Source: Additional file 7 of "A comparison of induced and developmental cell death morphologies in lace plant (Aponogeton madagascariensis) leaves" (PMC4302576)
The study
The authors expose pieces of lace plant leaf to heat, salt, acid or base at different strengths, film the living cells, and compare their morphology with that of the developmental programmed cell death that makes the holes in these leaves.

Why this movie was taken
It is the strongest of three salt treatments (100 mM, 400 mM and 2 M NaCl). The leaf is at the window stage, and the cells filmed are of the type that does not normally die during hole formation. A piece of about 5 mm2 was mounted in 2 M NaCl under a sealed cover slip and filmed with DIC optics in colour, in a single panel. There is no fluorescent marker: pink is natural anthocyanin in vacuoles of the underlying mesophyll, and green is chlorophyll in chloroplasts. Text and arrows were added by the authors. Observations were planned for at most 6 h; the movie was standardised to 1 min, about 300× real speed. No clock or scale bar is visible in the two frames checked.

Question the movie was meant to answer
How do the colour, contents and membranes of these cells look over time in 2 M NaCl?

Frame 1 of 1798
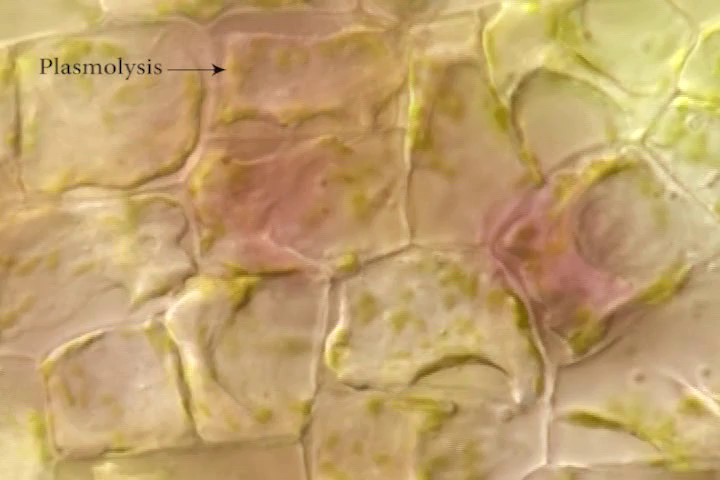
These are living leaf cells, each with a protoplast inside a stiff, porous wall. A large vacuole normally presses the plasma membrane and a thin layer of cytoplasm against that wall, so turgor keeps the cell firm. Chloroplasts lie in that layer. Lace plant leaves keep their anthocyanin in vacuoles of the mesophyll (PMC5486552), so the pigment is a natural indicator of whether mesophyll tonoplasts still hold their contents. Cells of this type normally survive while the lace plant makes its holes, so the experiment asks how they fail under an extreme imposed stress. Salt at 2 M is far more concentrated osmotically than ordinary cell sap, and it also threatens the cells with sodium and chloride toxicity.

Water loss has already collapsed turgor by this first frame. In the cell the authors mark, the protoplast has shrunk from a wall that keeps its outline, and several neighbours have curved, indented protoplast edges; salt solution has probably entered the gaps through the wall. Anthocyanin is strongest in two areas, and around the marked cell it tints the empty gap as deeply as the protoplast. Much of it therefore lies in mesophyll beneath the cells in focus, and it tells us little about the focal cells' own tonoplasts. Chloroplasts are still discrete and pigmented, many lying along the retracted edges. Plasmolysis alone does not show death: it requires a membrane that was still selectively permeable as the protoplast shrank.

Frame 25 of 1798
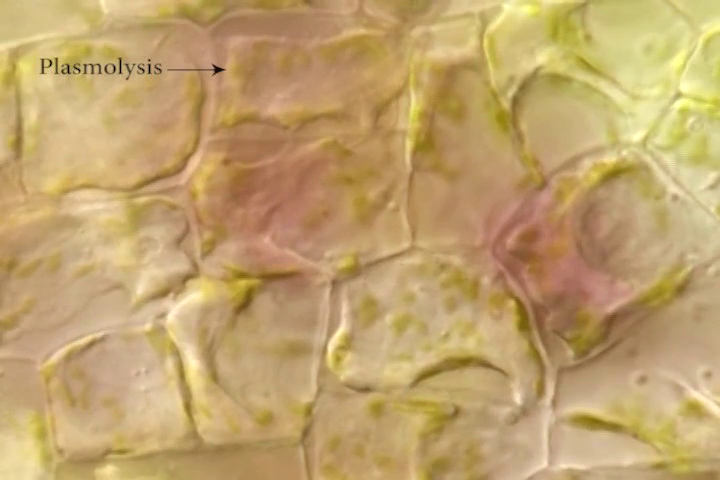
The protoplasts hold their shrunken shape over this interval, roughly four minutes of real time at the stated speed-up. The marked cell's gap from its wall and the inward-curved edge of the cell below the anthocyanin-rich ones stay essentially the same. Most of the fast water loss therefore probably happened before filming, leaving these protoplasts near osmotic balance with the salt, or too stiff or too firmly attached to the wall to shrink further.

Anthocyanin stays in the same two areas without visibly spreading or fading, so there is no sign of a large new leak through the tonoplast. Chloroplasts also keep their pigment and nearly their positions, so streaming is not carrying them around the cells. That could mean the cytoplasm has stalled, but chloroplasts can also be anchored in living cells, so stillness cannot separate survival from death.

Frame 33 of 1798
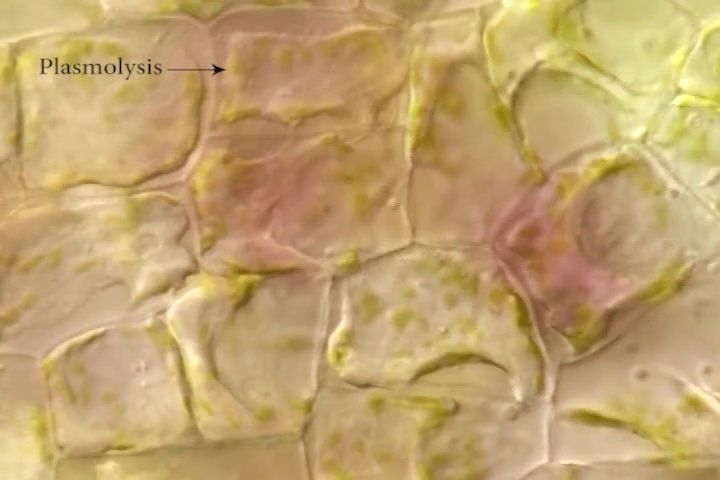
The cells remain plasmolysed, with no visible recovery or further collapse over roughly another 80 seconds of real time. The marked protoplast keeps its gap from the wall, and the inward-curved edge of the cell below the anthocyanin-rich ones shifts only slightly along with its walls, so the tissue or focus probably moved rather than the protoplast shrinking.

Neither protoplast swells back toward its wall, so there is no sign of turgor returning. That fits a protoplast in osmotic balance with the salt, but one whose membranes had already failed or stiffened could also hold this shape. Anthocyanin still occupies the same two areas, which argues against a sudden large loss from those vacuoles, although a slow leak would be hard to see in so short a time. The chloroplasts stay pigmented and in place, adding no new evidence about whether the cells are alive.

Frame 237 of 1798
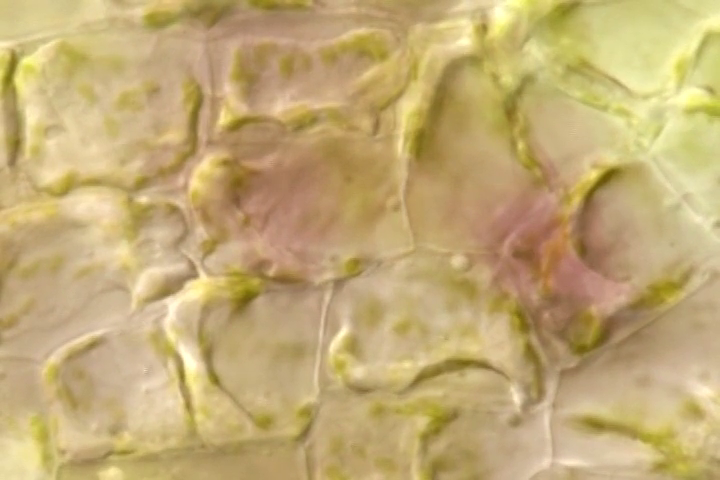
Some protoplasts change shape slowly over roughly half an hour, so the steady state seen earlier was not complete osmotic or mechanical balance. The tall cell beside the anthocyanin-rich ones now has a chloroplast-lined edge curving away from its wall, and the left end of the protoplast below the marked cell gathers into a thick, rounded lobe. The marked protoplast and its left neighbour stay shrunken, but their edges become more scalloped. Slow water loss, with cytoplasm peeling from remaining wall attachments, could produce this; a drift in focus probably exaggerates it.

The deeply indented cell below keeps nearly the same curve, so the response differs between cells. No protoplast swells back to its wall or visibly bursts.

Anthocyanin stays concentrated in the same two areas, so at least some tonoplasts probably still hold it. Its softer look in the left patch cannot be read as leakage, because focus and overall colour also shift. Chloroplasts remain pigmented, though in some cells they sit in more clumped bands along the protoplast edge.

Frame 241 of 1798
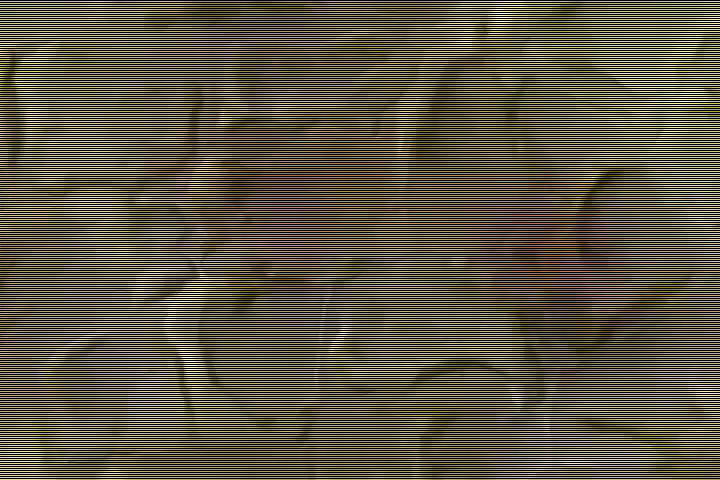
The cells stay plasmolysed, with no resolvable change over roughly 40 seconds of real time. The deep inward curve of the protoplast below the anthocyanin-rich cells, the rounded edge beside the right-hand anthocyanin patch and the retracted edges of the lower neighbours all keep their shape and place. No protoplast has visibly swollen back to its wall or collapsed, which fits the slow pace of the earlier reshaping.

A striped recording fault darkens and distorts colour across the whole field, so the apparent dulling cannot be read as anthocyanin leaking, vacuolar pH changing or chlorophyll breaking down. A reddish tint persists where anthocyanin was concentrated, giving no evidence of a sudden large loss, but small leaks, the state of individual chloroplasts and fine membrane damage cannot be judged here. Whether these cells are still alive remains open.

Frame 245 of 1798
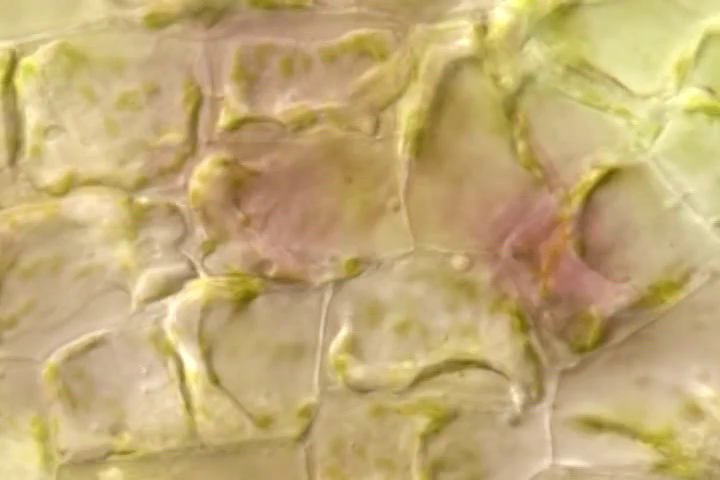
The cells have stayed plasmolysed over roughly another 40 seconds, and with the recording fault gone, the tissue shows no sudden membrane failure. The deeply indented protoplast below the anthocyanin-rich cells keeps its curve, and its neighbours remain pulled back from their walls, so no turgor has returned.

Anthocyanin still fills the same two areas, so the vacuoles that hold it have not suddenly emptied. In the right-hand area the tint declines gradually across the sharply focused, chloroplast-lined edge, and on the other side it spreads softly across a cell wall into the neighbour. Pigment held only inside this shrunken protoplast should stop where the protoplast stops. At least part of it therefore probably belongs to out-of-focus mesophyll underneath, and the tonoplast of the cell in focus cannot be judged from it.

Chloroplasts also remain discrete and pigmented along the retracted edges, so the darkening in the last frame was not chlorophyll loss. Retained pigment suggests that some mesophyll tonoplasts are intact, but does not show that the plasma membranes or the cells are still functioning.

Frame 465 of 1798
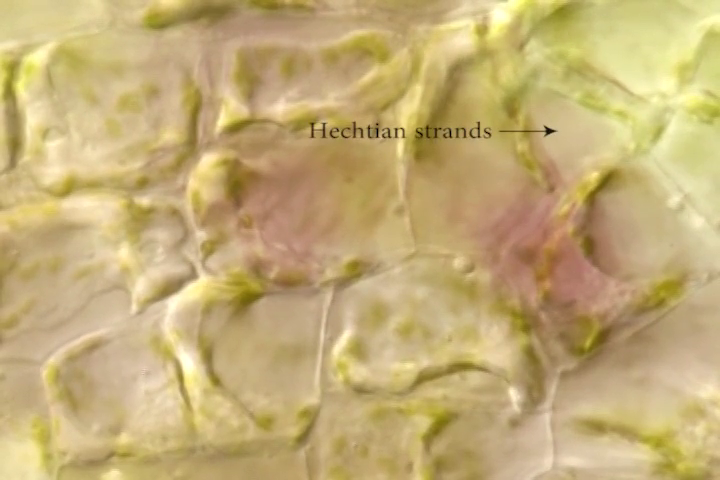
The plasmolysed protoplasts mostly hold their shape over roughly 37 minutes, and the authors now mark Hechtian strands in the empty gap of the chloroplast-rich cell that adjoins the cell with the right-hand anthocyanin patch. In other plant cells these are fine threads that connect a plasmolysed protoplast's plasma membrane to its wall (PMC7284614). No thread can be made out clearly here, so their presence rests on the label, but it fits the earlier idea that wall attachments restrain these protoplasts. Such anchoring could help explain their scalloped, concave edges and where retraction stalls.

The clearest change is gradual: the smooth curved protoplast edge beside the right-hand patch becomes more uneven as chloroplasts stand out along it. Slow local slackening or rearrangement of the cytoplasm could do this, although focus also drifts.

Anthocyanin remains concentrated in both areas, so no large leak from the underlying vacuoles is visible. Strands would show that membrane stayed attached during shrinkage; they do not prove that the cells are alive now.

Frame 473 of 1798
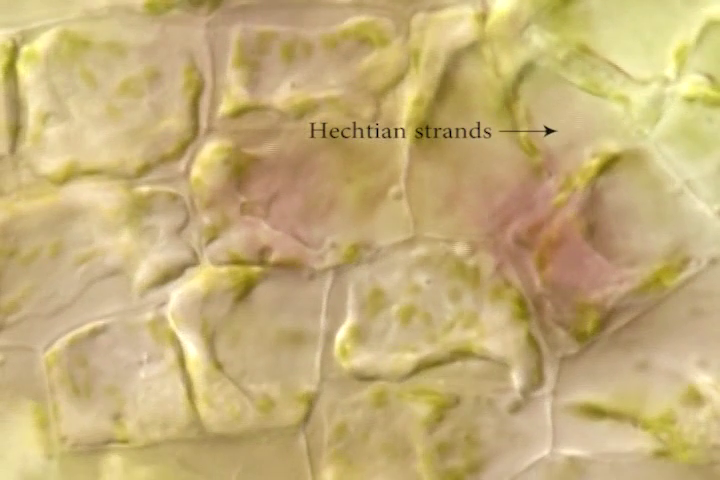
The protoplasts stay plasmolysed, with no convincing change in volume over about 80 seconds of real time. Cell outlines sharpen together and shift slightly within a few frames, so a change of focus explains this better than many cells remodelling at once. The apparent loosening along the edge beside the right-hand anthocyanin patch, noted earlier, may therefore owe more to focal depth than I allowed.

The new focal plane shows continuous, rounded protoplast edges set back from intact walls, with no visible burst or return of turgor. A fine boundary now crosses the left anthocyanin patch, with pigment richer on one side and paler on the other. It is probably the edge of a shrunken protoplast or vacuole coming into focus, but overlapping layers prevent identifying it as tonoplast. Pigment remains localised and chloroplasts discrete, so there is still no sign of a large vacuolar leak, and viability stays unresolved.

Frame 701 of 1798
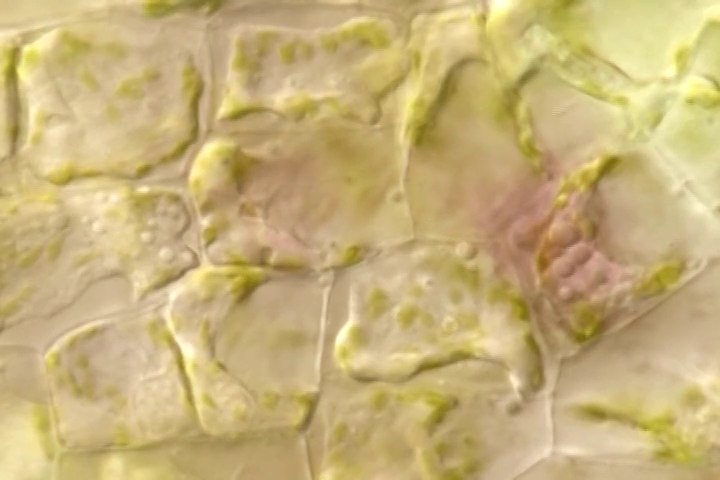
The membranes inside these plasmolysed cells are now reorganising, while their walls and most protoplast outlines hold. Over roughly 38 minutes, the smooth interior of the right-hand cell fills with a cluster of rounded bodies. The first bulges appear within about six minutes, and distinct spheres crowd it by mid-interval. The tonoplast may be folding as the shrunken vacuole loses volume: in tobacco cells under osmotic stress, seemingly separate small vacuoles proved to be one continuous, folded compartment, and PEG-stressed cells formed membrane-bound spheres inside the vacuole (PMC1190192). Vesicles pushed into the sap from the cytoplasm could look similar.

The cell left of the other anthocyanin patch changes later and faster: its smooth lobe fills with clear vesicles within about the last six minutes. Smaller rounded bodies also appear in lower neighbours, so the response is widespread but not synchronised.

Anthocyanin behind the right-hand spheres pales only modestly, but the left patch steadily loses more than half of its excess tint, with no matching jump in focus. Vacuoles under the left patch are therefore probably leaking, although a pH change could also pale the pigment. Vesiculation suggests worsening membrane stress, but does not by itself date death.

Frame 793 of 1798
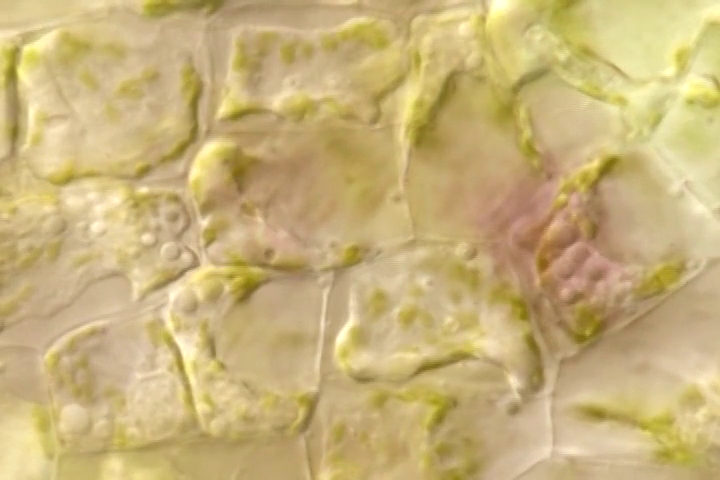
Vesiculation spreads to more cells over roughly 15 minutes, while the protoplasts stay plasmolysed with almost unchanged outlines. In the deeply indented protoplast below the left anthocyanin patch, rounded bodies emerge gradually at its upper end. In the cell to its left, a large clear sphere appears near the base, faint by mid-interval and distinct in the last third, with a smaller one beside it. The cell above, already full of vesicles, changes less, although one near its corner becomes larger and rounder.

Smooth, round outlines suggest sealed membranes holding fluid under slight tension. Because the protoplasts do not visibly swell, water is probably moving between internal compartments, or folded vacuole membrane is rounding up and merging. Swollen endomembranes or organelles could look the same, and some bodies may simply be rising into focus.

Anthocyanin hardly changes in either patch. The right-hand area keeps its tint, so vacuoles holding pigment there have not broadly ruptured, but that does not show whether the spheres in front of it are sealed. The left patch stays pale. Chloroplasts remain pigmented.

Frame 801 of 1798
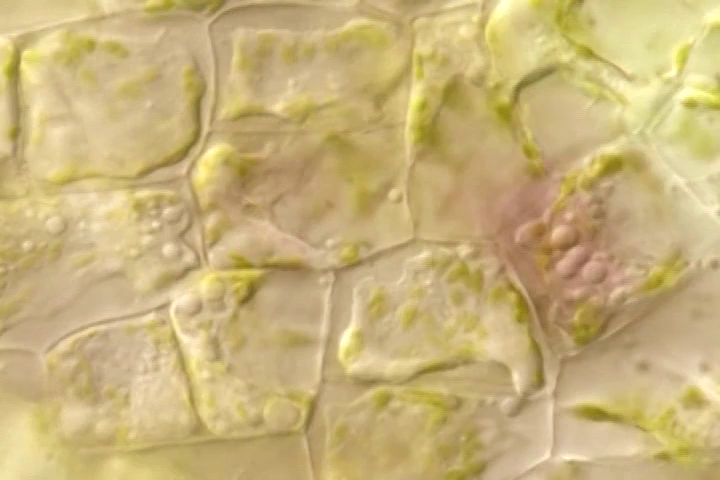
The cells stay plasmolysed and vesiculated over about 80 seconds of real time, with no convincing new rupture or swelling. Walls, chloroplasts and vesicles across the tissue change sharpness together in one abrupt step, then hold still, so a shift in focal depth explains this better than sudden remodelling.

The new depth shows the right-hand cluster as separate, smooth spheres. Two of the three largest now look paler at their centres than the anthocyanin-tinted material around them. Clear vesicles lying in front of pigmented sap, or displacing it, would look like this, whereas sealed fragments of a pigmented vacuole should be at least as strongly tinted as their surroundings. The clear-vesicle reading is therefore the better one, although pigment above or below blurs the contrast.

In the left patch, faint anthocyanin lies beside a sharp oblique boundary with fine folds, probably a slack tonoplast or protoplast edge. Some pigment remains in that area, but a slow leak is still possible.

A large clear sphere now stands out at the base of the deeply indented protoplast, while the one in its left neighbour fades, so the timing of vesicle appearance I gave earlier may partly reflect depth.

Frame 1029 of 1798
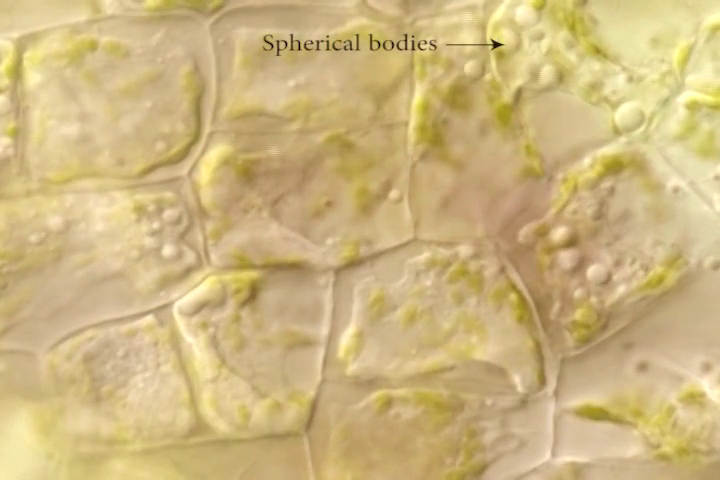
Anthocyanin is now disappearing from the right-hand patch, while the plasmolysed protoplasts keep nearly the same outlines. Behind the right-hand cell it fades through most of these 38 minutes, but where the patch extends softly under the neighbouring cell it holds for about 26 minutes and then loses roughly a third of its tint. No burst is visible. Different mesophyll vacuoles are probably becoming leaky at different times, letting pigment spread and dilute; a rise in vacuolar pH could also bleach it. The authors' untreated cells keep their anthocyanin through a six-hour film, so this loss probably comes from the salt.

The right-hand cell's spheres stay round as they turn nearly clear, which fits clear bodies losing the tinted background behind them.

Vesiculation also reaches the chloroplast-rich cell above, where the authors mark spherical bodies. Most appear rather suddenly late in the interval, including a large clear one, with no matching tissue-wide focus change. In the deeply indented protoplast, by contrast, paired upper spheres become one elongated body and the basal sphere disappears, suggesting fusion or collapse. Chloroplasts remain pigmented.

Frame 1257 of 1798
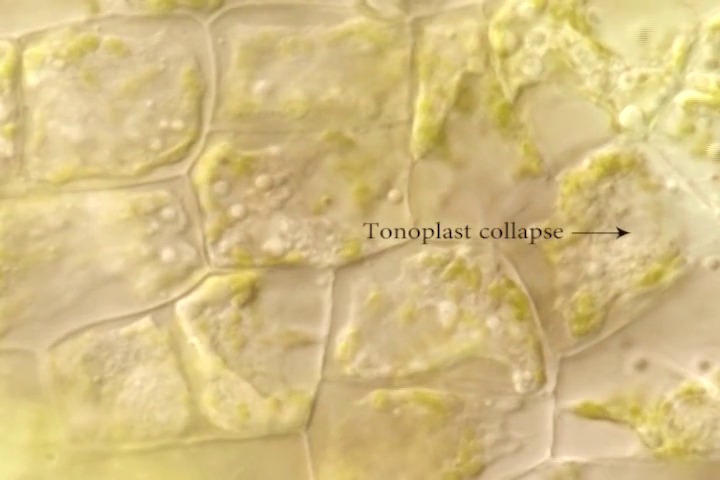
The vacuole system of the right-hand cell is failing: its spheres blur and disappear over roughly 38 minutes, leaving granular contents and clumped chloroplasts where the authors now mark tonoplast collapse. Granularity builds from the first third, and the last clear sphere dims to a faint outline in the final few minutes. No bursting is visible, so the membranes probably lose their form gradually. Anthocyanin nearby fades to a trace, as expected if mesophyll vacuoles are leaking too, but pigment beneath this cell cannot show whether its own tonoplast leaked before it collapsed.

The cell over the left patch lags behind. Its smooth, folded boundary persists for most of the interval, then gives way to a crowd of vesicles within about six minutes. The cell below and to its right fills with clear bodies earlier, and many then become indistinct. Vesiculation thus seems to precede collapse, on a different schedule in each cell, although focus affects some bodies.

Protoplasts largely keep their outlines without swelling, and chloroplasts keep their pigment. That retention does not argue for viability: in the right-hand cell, at least, tonoplast collapse makes recovery very unlikely.

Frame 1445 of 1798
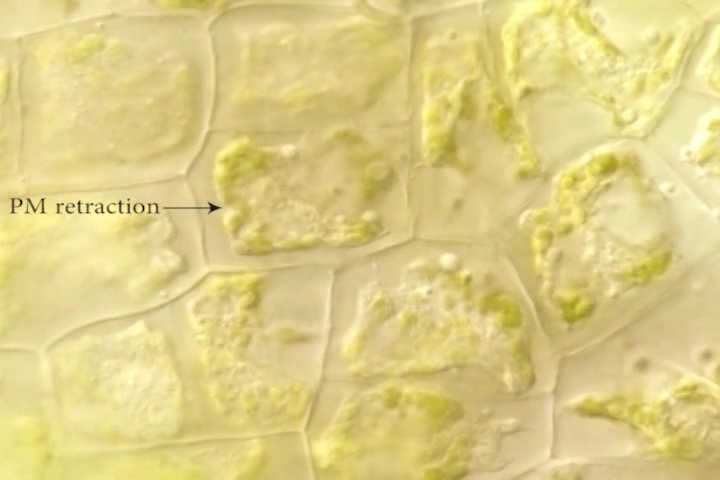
The plasma membranes are now pulling further from the walls, a second retraction hours after the first osmotic shrinkage. In the cell over the left anthocyanin patch, vesicles lose definition over the first half of these roughly 31 minutes; the protoplast then peels from its left and lower walls, where the authors mark PM retraction. The right-hand cell, already marked for tonoplast collapse, also draws in, widening the gap along its lower right wall. The failing vacuole systems have probably leaked solutes, with water following, while wall attachments gave way. The deeply indented protoplast turns granular, loses its smooth curved edge and also draws in, so the collapse is spreading.

Inside the right-hand cell, a small clear sphere appears early and grows into a large clear space as chloroplasts round up around it. This qualifies my account of total vacuole failure there: a surviving fragment may be swelling, or contents may be clumping around an empty cavity.

Anthocyanin is nearly gone, although a field-wide colour shift exaggerates this. Chloroplasts stay pigmented and walls hold, so the collapse is of membranes and cytoplasm, and recovery looks very unlikely.

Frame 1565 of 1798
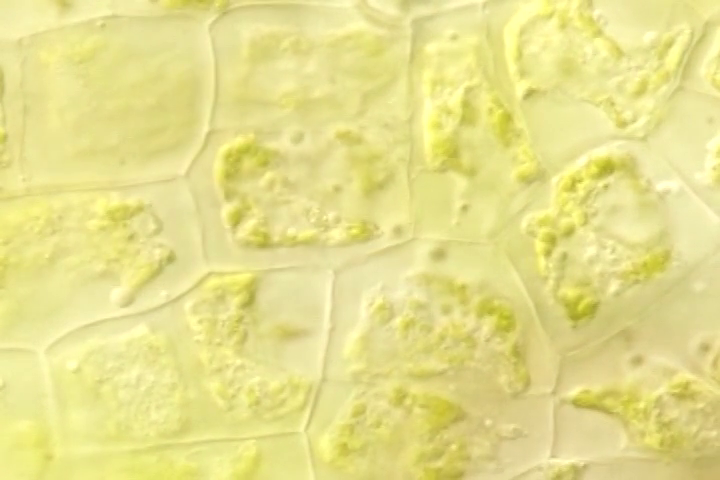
The second retraction has largely stalled in the cells that failed earlier, but another cell now collapses abruptly. Near the end of these 20 minutes, the far-left protoplast turns within about 30 seconds from a smooth, blurred body into a granular one with sharply defined chloroplasts and a clear bleb at its lower tip, then holds still. No neighbour changes at that moment, so a focus shift is unlikely. Its vacuole or plasma membrane probably gave way in one step, bringing the shrunken contents into view.

Elsewhere, the protoplast marked for PM retraction keeps its new gap, and the deeply indented one below it draws in no further. In the right-hand cell, the clear space stops growing and keeps its smooth edge, which favours an enclosed vesicle or vacuole fragment over a cavity between clumps.

Several bright spheres also turn into dark, soft spots, at different times in the left-patch cell and the cell below and to its right. They may be losing their contents or slipping out of focus individually, because no field-wide change accompanies them.

The residual anthocyanin tint fades across most of the tissue and lasts longest near the lower right-hand cells, while the whole field brightens. Chloroplasts stay pigmented, and no protoplast recovers.

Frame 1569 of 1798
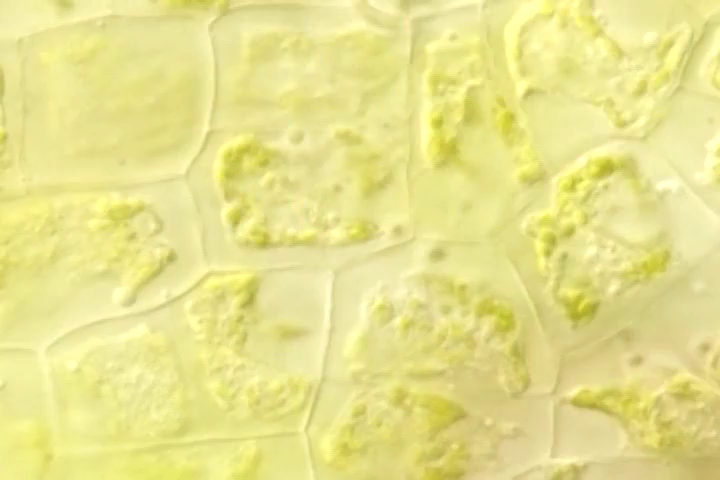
In the narrow cell between the left-patch and right-hand cells, internal membranes give way within roughly 30 seconds of real time. Before this, a thin, stalked tail of cytoplasm separated two smooth-edged clear compartments below the chloroplasts. Now the tail and the sharp edge above it vanish, the compartments merge into one uniform area, and the chloroplasts above draw into a narrower clump. Two vesicles or vacuole fragments have probably fused as the partition between them tore; rupture of the plasma membrane, or snapping of a remaining wall attachment, could look much the same. A tissue-wide focus change is unlikely, because surrounding protoplasts stay much the same, though the lost tail could have slipped out of focus as the contents moved.

This is the second abrupt failure within a few minutes, after the far-left cell, while the cells that failed earlier stay static. The clear space in the right-hand cell persists, and chloroplasts keep their pigment even in the cell that has just changed, so chlorophyll is a poor guide to membrane integrity here.

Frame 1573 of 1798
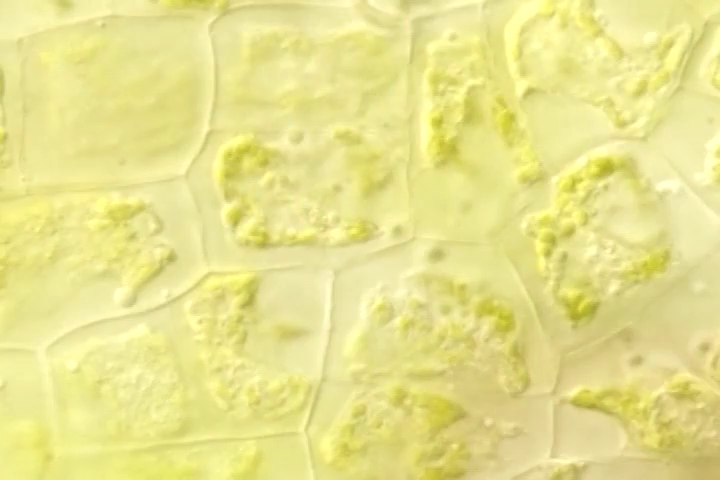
The cells hold still over roughly 40 seconds, so the sudden change in the narrow cell was a brief event rather than the start of a continuing collapse. Its two chloroplast clumps stay where they settled, which fits tension being released in one step, with little force left to move the contents. The right-hand cell also keeps its chloroplast clusters and its smooth-edged clear space, and the plasmolysed neighbours neither shrink further nor swell back toward their walls.

Below the clumps in the narrow cell, the merged clear area still ends at faint, rounded edges inside the wall corners. If those edges are membrane, the outer boundary survived while only the inner partition was lost, which favours fusion of two compartments over rupture to the outside. A residual wall layer or out-of-focus tissue could look the same. Chloroplasts remain pigmented, which again says little about whether the membranes are intact.

